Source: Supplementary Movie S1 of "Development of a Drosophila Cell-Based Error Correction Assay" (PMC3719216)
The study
The authors express human kinesin-5 (Eg5), a mitotic motor protein, in Drosophila S2 cells, whose own kinesin-5 (Klp61F) is not affected by available small-molecule inhibitors. They want a fly cell line in which kinesin-5 can be reversibly inhibited, to study how faulty kinetochore-microtubule attachments are corrected.

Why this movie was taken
It is part of the basic description of the human motor in fly cells. Live S2 cells from a stable line carry GFP-α-tubulin (microtubules) and copper-inducible human Eg5-mCherry; no RNAi or inhibitor is mentioned for this movie. One cell is followed through mitosis. Layout: upper left, tubulin in grey; upper right, human Eg5 in grey; lower left, merge (tubulin green, Eg5 red, overlap yellow); lower right, clock. The clock runs from 00:00 to 66:08, apparently min:s, with 67 frames, so about 1 min apart. Scale bar 10 µm.

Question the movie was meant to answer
Where is human Eg5 in a Drosophila cell, relative to the microtubules, and does its distribution change over the course of mitosis?

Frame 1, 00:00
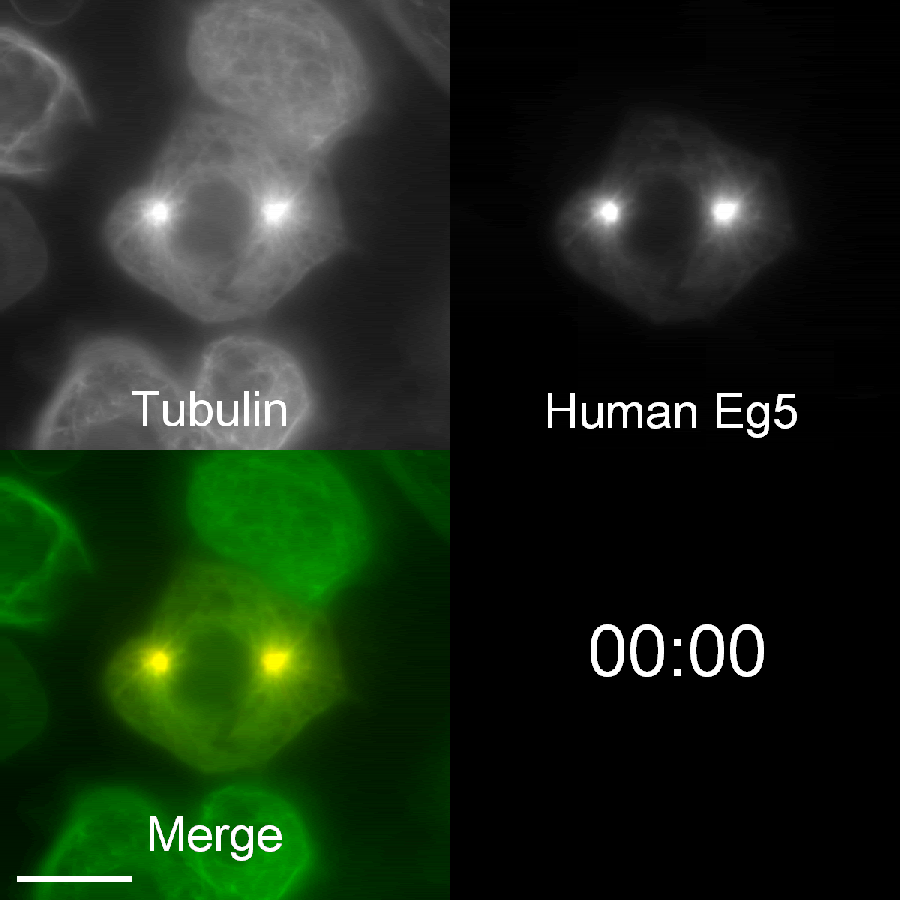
This S2 cell is in prophase, with its two centrosomes already on opposite sides of a nucleus that still seems closed. Each nucleates a compact aster, and the round nuclear region between them, about as wide as the gap between the asters allows, largely excludes both GFP-tubulin and Eg5-mCherry. The poles are about 10 µm apart, so most of their separation happened before filming.

Kinesin-5 is a four-headed motor that crosslinks microtubules and walks toward their plus ends. Where microtubules from opposite poles overlap antiparallel, it slides them apart, helping to build and hold a bipolar spindle. Native Klp61F is presumably still present here, so bipolarity cannot be credited to the human protein. The movie asks whether human Eg5 recognises fly microtubules and whether its pattern shifts through mitosis.

Eg5 already concentrates at both asters, overlapping tubulin and faintly following astral fibres, with a dimmer cytoplasmic pool. Enrichment near minus ends is striking for a plus-end motor; in vertebrate cells, Cdk1 phosphorylation promotes spindle binding, and dynein and TPX2 help hold it poleward. High microtubule density could also explain it. Neighbouring cells have interphase-like microtubule arrays but no visible Eg5, probably because induction varies between cells, so they cannot show the motor's interphase location.

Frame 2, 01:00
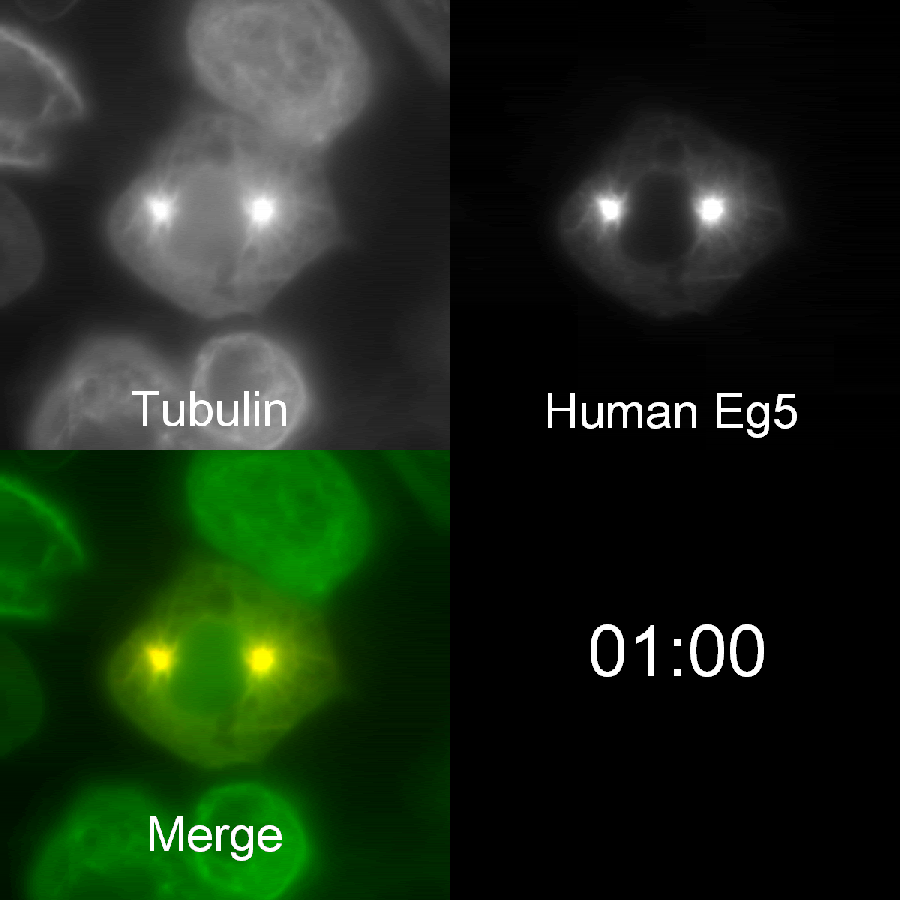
The nucleus has begun to open and the cell is moving from prophase into prometaphase: within this minute GFP-tubulin has flooded the nuclear region to slightly above the level of the surrounding cytoplasm, yet Eg5-mCherry remains shut out. The signal inside is smooth, without fibres, so it is mostly soluble tubulin rather than invading microtubules. The envelope was therefore probably closed at 00:00 and is now leaky rather than gone. Mitosis in S2 cells is semi-closed: prometaphase starts when openings form in the envelope near the poles, while the rest of the membrane persists for a time, and soluble tubulin is known to collect in the nucleoplasm soon afterwards (PMC6003134). A tubulin dimer would probably pass such a barrier more easily than a large kinesin-5 tetramer; Eg5's binding to microtubules outside may also delay it.

Eg5 still concentrates at both asters and along their fibres. The poles have drawn closer, from about 10 to 9 µm, mainly as one aster moved inward. Reduced nuclear resistance could allow that, but one interval cannot establish the cause.

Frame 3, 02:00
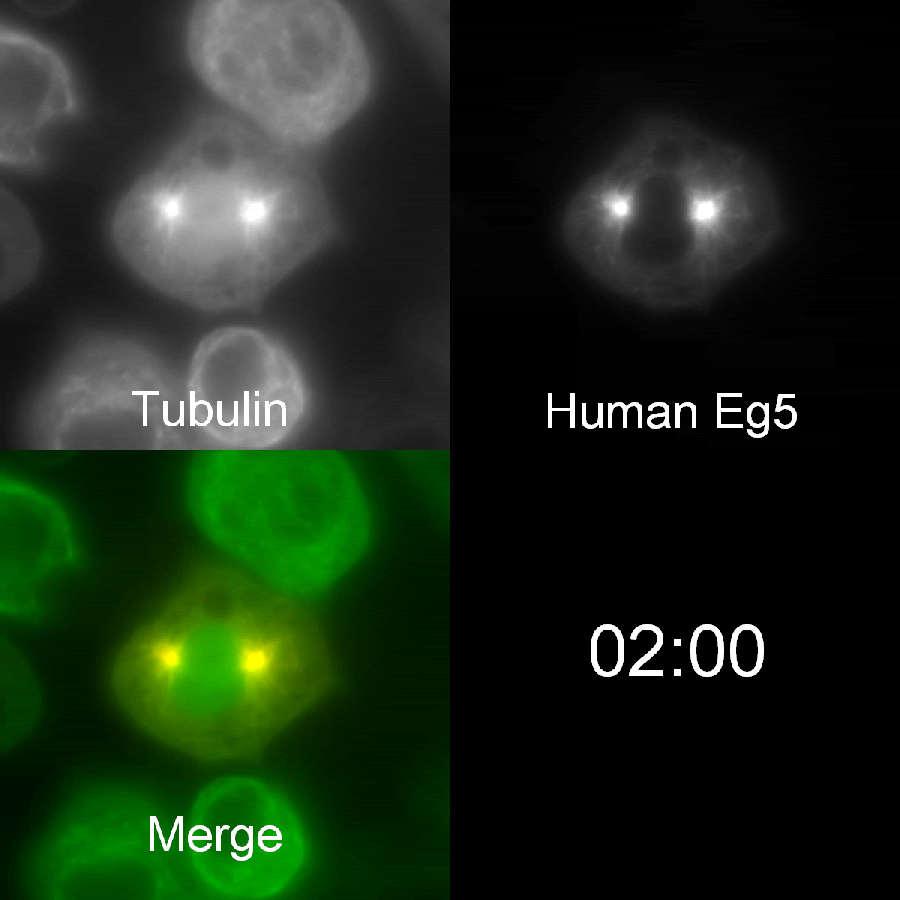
The nuclear space is now clearly concentrating tubulin rather than simply admitting it. GFP-tubulin there has climbed from just above the cytoplasmic level to well over one and a half times that level, while Eg5-mCherry remains excluded. Free diffusion alone would only even out the two sides, so something must be retaining tubulin, or the space must hold fewer volume-excluding organelles than the cytoplasm; mitochondria and other membranous organelles are known to be kept out of this region in S2 cells (PMC6003134). The signal is still smooth, favouring soluble tubulin, though short microtubules too fine to resolve are possible. The sharp Eg5 boundary supports a remaining selective barrier, probably the persisting nuclear envelope.

The poles continue inward, from about 9 to 7.5 µm, now with both asters moving, and the nuclear region narrows between them as if its boundary has softened. Inward forces, perhaps from Ncd or weakened cortical pulling, seem to be winning. Eg5 stays on the asters and their fibres, with no visible overlap zone between the poles where it could push back.

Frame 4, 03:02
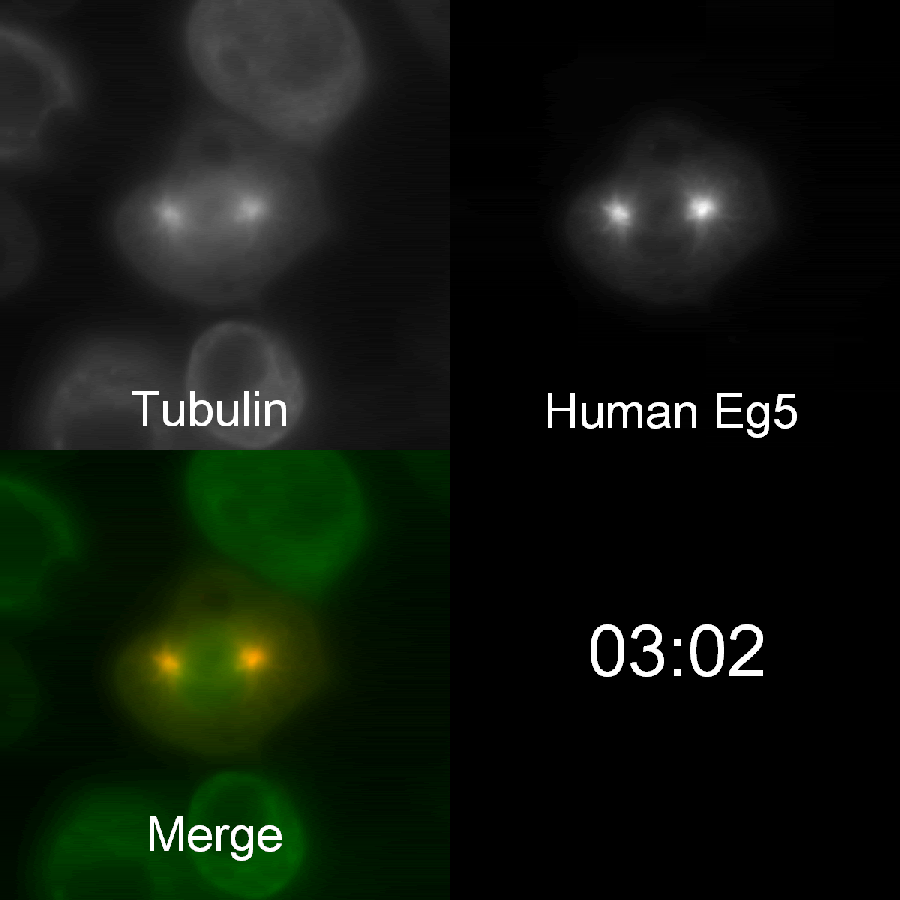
The nuclear space now admits the motor. Between the asters Eg5-mCherry has risen from clearly below the neighbouring cytoplasm to at least its level, and the sharp dark outline of the nucleus has shrunk to a faint trace. Tubulin crossed within the first minute and Eg5 about two minutes later, which fits a barrier that opens progressively and passes dimers before large tetramers. Light from the bright asters spreads into this narrow space, so the exact level reached by the motor is uncertain, but the loss of the dark boundary is not explained by that.

Tubulin in the space stays about twice the cytoplasmic level but is no longer even: a darker round patch lies between the poles with brighter signal around it. This is probably condensed chromosomes excluding tubulin, perhaps with the first microtubules growing around them, though no fibres are resolved.

The poles have nearly stopped converging, at about 7.2 µm, so inward and outward forces are roughly balanced for now. Eg5 still peaks at both asters, with no midzone enrichment to credit for that balance. Tubulin dimmed by about half in neighbouring cells too, so it does not report depolymerisation.

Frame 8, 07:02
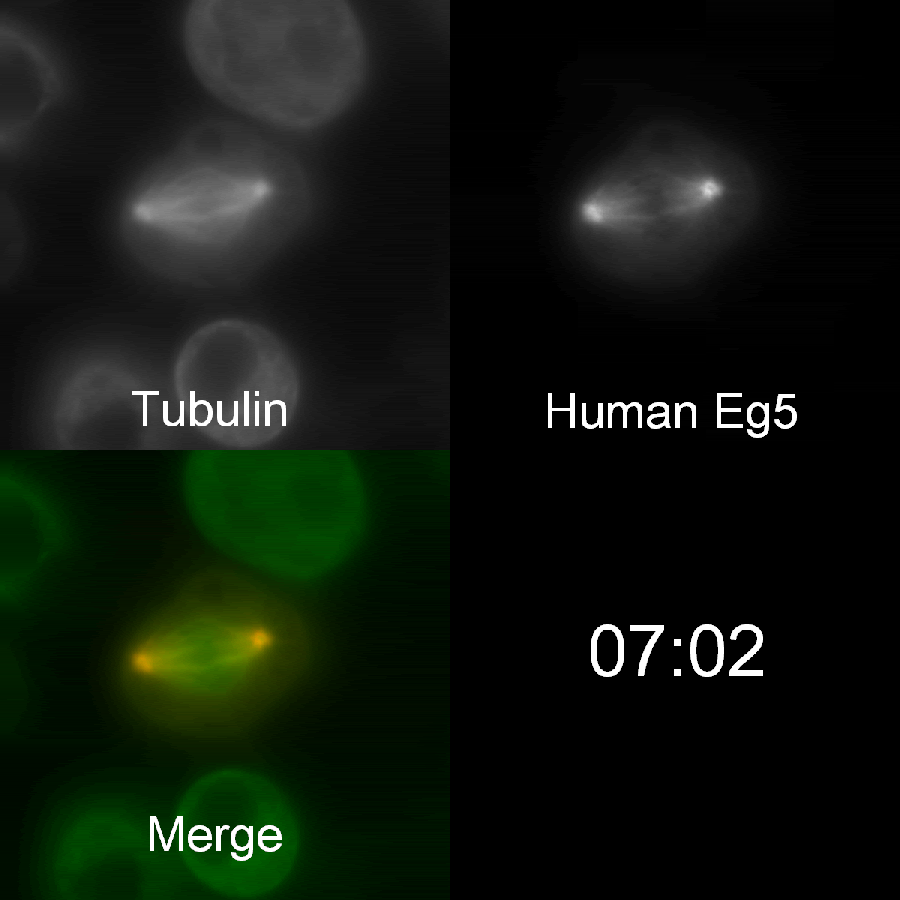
The cell has built a bipolar prometaphase spindle in the former nuclear space. Eg5-decorated fibres reach inward from both poles by about 05:02, and by 07:02 tubulin bundles span pole to pole. These fibres confirm Eg5's entry. Small dark gaps among them are probably chromosomes; neither their alignment nor kinetochore attachment can be judged here.

The poles have reversed their earlier approach, separating from about 7.2 to 10.5 µm, slowly at first and at roughly 1 µm/min over the last two minutes. This elongation accompanies bundle formation, as expected if antiparallel sliding and polymerisation now outweigh inward forces. Native Klp61F, human Eg5 and cortical pulling could all contribute.

Eg5's distribution has changed from asters to spindle: it now extends along the fibres but fades toward the middle, where tubulin stays strong. Its pole bias therefore does not simply follow microtubule density, favouring poleward transport or retention. Antiparallel overlaps could still be served by the dimmer Eg5 there.

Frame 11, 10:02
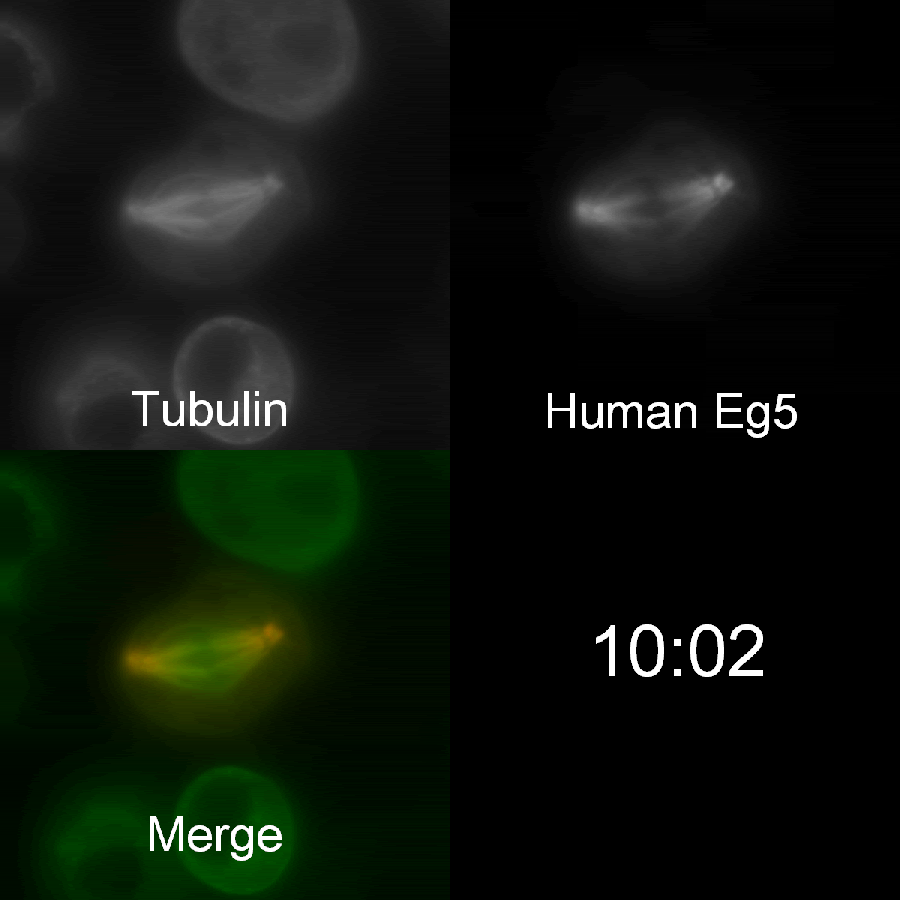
The cell is still lengthening its spindle, and its microtubules now form distinct bundles, so prometaphase assembly continues with no sign of anaphase. The poles move from about 10.5 to 12.3 µm apart, roughly 0.6 µm/min, a little over half the earlier rate. Outward sliding and growth therefore still exceed inward forces, but probably by a shrinking margin as the spindle nears its steady-state length.

The tubulin bundles are separated by darker gaps, with the outer ones bowed. The image sharpens slightly in the last minute, so bundles may be better resolved rather than truly thicker. Some are probably kinetochore fibres, but without a chromosome or kinetochore marker they cannot be told from interpolar bundles.

Eg5-mCherry has become less point-like: the polar peaks are weaker, and the motor occupies broader streaks along the fibres of each half-spindle. It still thins out at the middle, where tubulin continues, which supports a real poleward bias. General dimming could lower the peaks, but would not by itself broaden the pattern, and the sharper image argues against defocus; redistribution onto growing bundles is the likelier reason.

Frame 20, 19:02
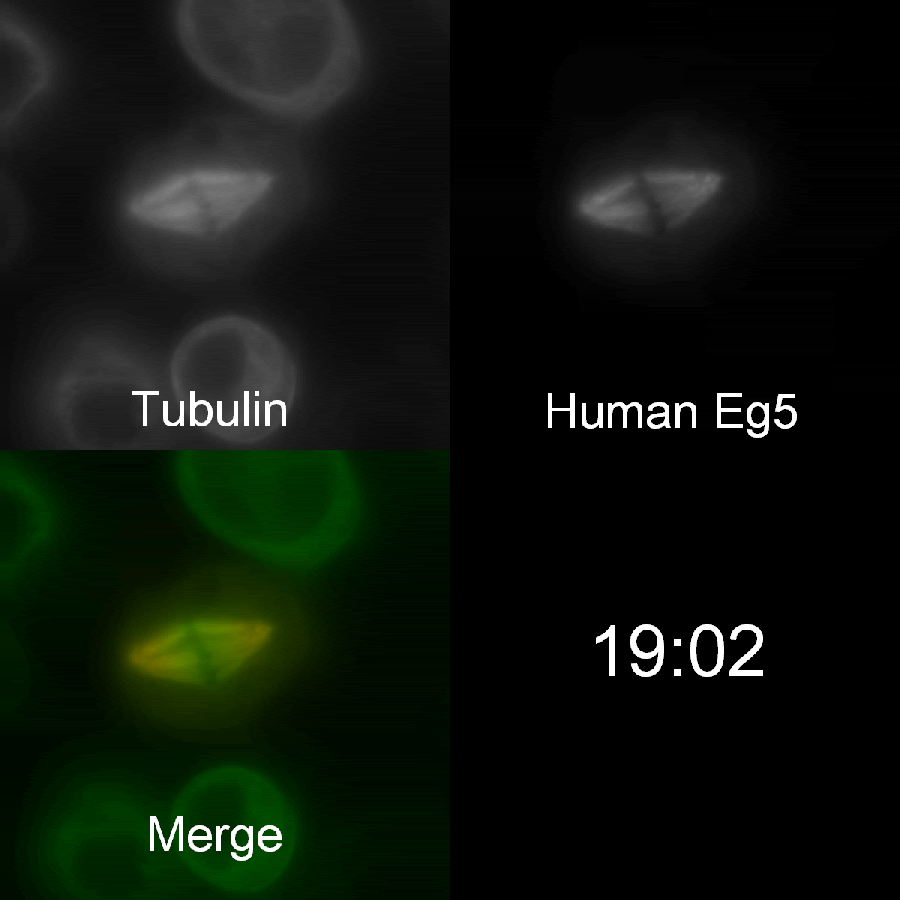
The cell appears to have reached metaphase, with its chromosomes probably gathered into a plate. A dark gap opens between the half-spindles, first in Eg5 at about 14:02 and in tubulin by 16:02, and by 18:02 it is a narrow band across the spindle, roughly perpendicular to its axis. Dense bundles end at the band from both sides, as expected of kinetochore fibres, although neither chromosomes nor kinetochores are labelled.

The poles reach about 13 µm apart between 12:02 and 15:02 and then draw in to about 11.5 µm by 19:02, so the spindle overshoots and shortens as the plate forms. Chromosomes coming under tension from both poles could pull the poles inward, though a slight tilt would also shorten the visible length. There is no sign of anaphase.

Eg5-mCherry now fills both half-spindles almost to the band, with only mild polar peaks, so the strong pole bias seen earlier belongs to assembly rather than to all of mitosis. Redistribution along the denser kinetochore fibres is a likely reason. Eg5 drops more sharply than tubulin at the band, where some microtubules still cross. Those may include antiparallel overlaps, but human Eg5 is not visibly enriched on them, so sliding there would need little of it or rely on presumed native Klp61F.

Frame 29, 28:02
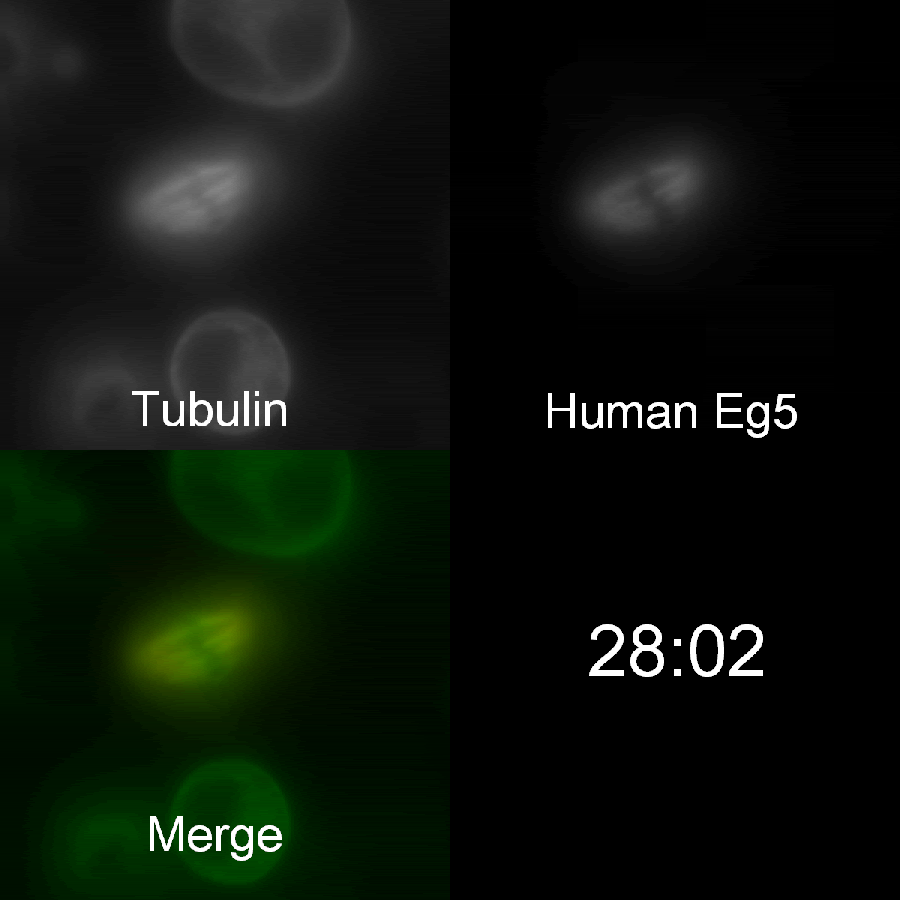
The cell is holding in metaphase, about 27 minutes after its nucleus began to open. The band presumed to hold the chromosomes still lies between the half-spindles and has neither split nor widened steadily, so there is no sign of anaphase. The checkpoint may still be waiting on attachments, but without a kinetochore marker this cannot be tested.

The spindle turns by about 10 degrees and its visible length from end to end keeps falling, from about 12.5 to 10 µm, while its ends become blunt and hazy. A tilting spindle or focal drift could explain this (neighbouring cells also change focus), so it is weak evidence for a real loss of outward force.

Eg5-mCherry stays on both half-spindles and remains sparse at the band, even where tubulin bundles now cross it more visibly. That strengthens the view that the motor does not concentrate on central overlaps in metaphase. The cell's total Eg5 signal falls by a steady 2% per minute, the same pace as before the plate formed, while tubulin holds. That points to bleaching rather than loss of the motor from the spindle.

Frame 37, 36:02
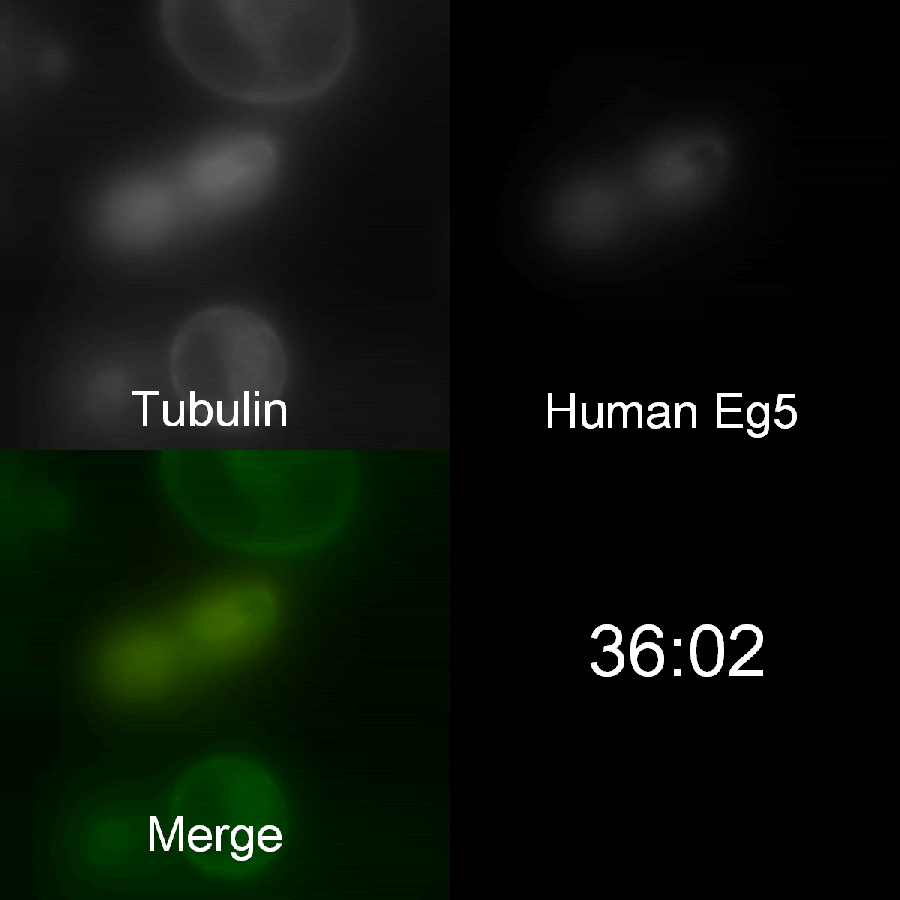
The cell has left metaphase: anaphase begins between 29:02 and 30:02, and by 36:02 it is probably in telophase. By 30:02 the dark chromosome band has given way to tubulin across the middle, consistent with separase cutting cohesin and the sister chromatids moving apart, though no chromosome marker shows this. The spindle lengthens from about 10 to 13 µm by 32:02, then more slowly to about 14. A rate near 1 µm/min matches the average anaphase B rate in S2 cells (PMC3080273), in which sliding of overlaps separates the poles, probably with native Klp61F contributing.

Eg5-mCherry changes place twice. At 30:02 and 31:02 it gathers toward both poles and is weak in the tubulin-rich midzone, as expected if it rides on shortening kinetochore fibres. Over the next two minutes the polar peaks disperse, far faster than bleaching, and by 35:02 the motor is broadly brightest in the body of each half, with a dip between. Another cell of this line, in better focus, makes the same move from the poles to both flanks of the central spindle, so this is probably a real redistribution that defocus blurs. It never enriches at the midzone during the fastest elongation.

From about 35:02 both proteins thin at a central waist, suggesting furrow ingression, although no cortical marker confirms it. At the same time a round patch near one pole becomes low in Eg5 but less so in tubulin, probably a segregated chromosome mass or reforming nucleus.

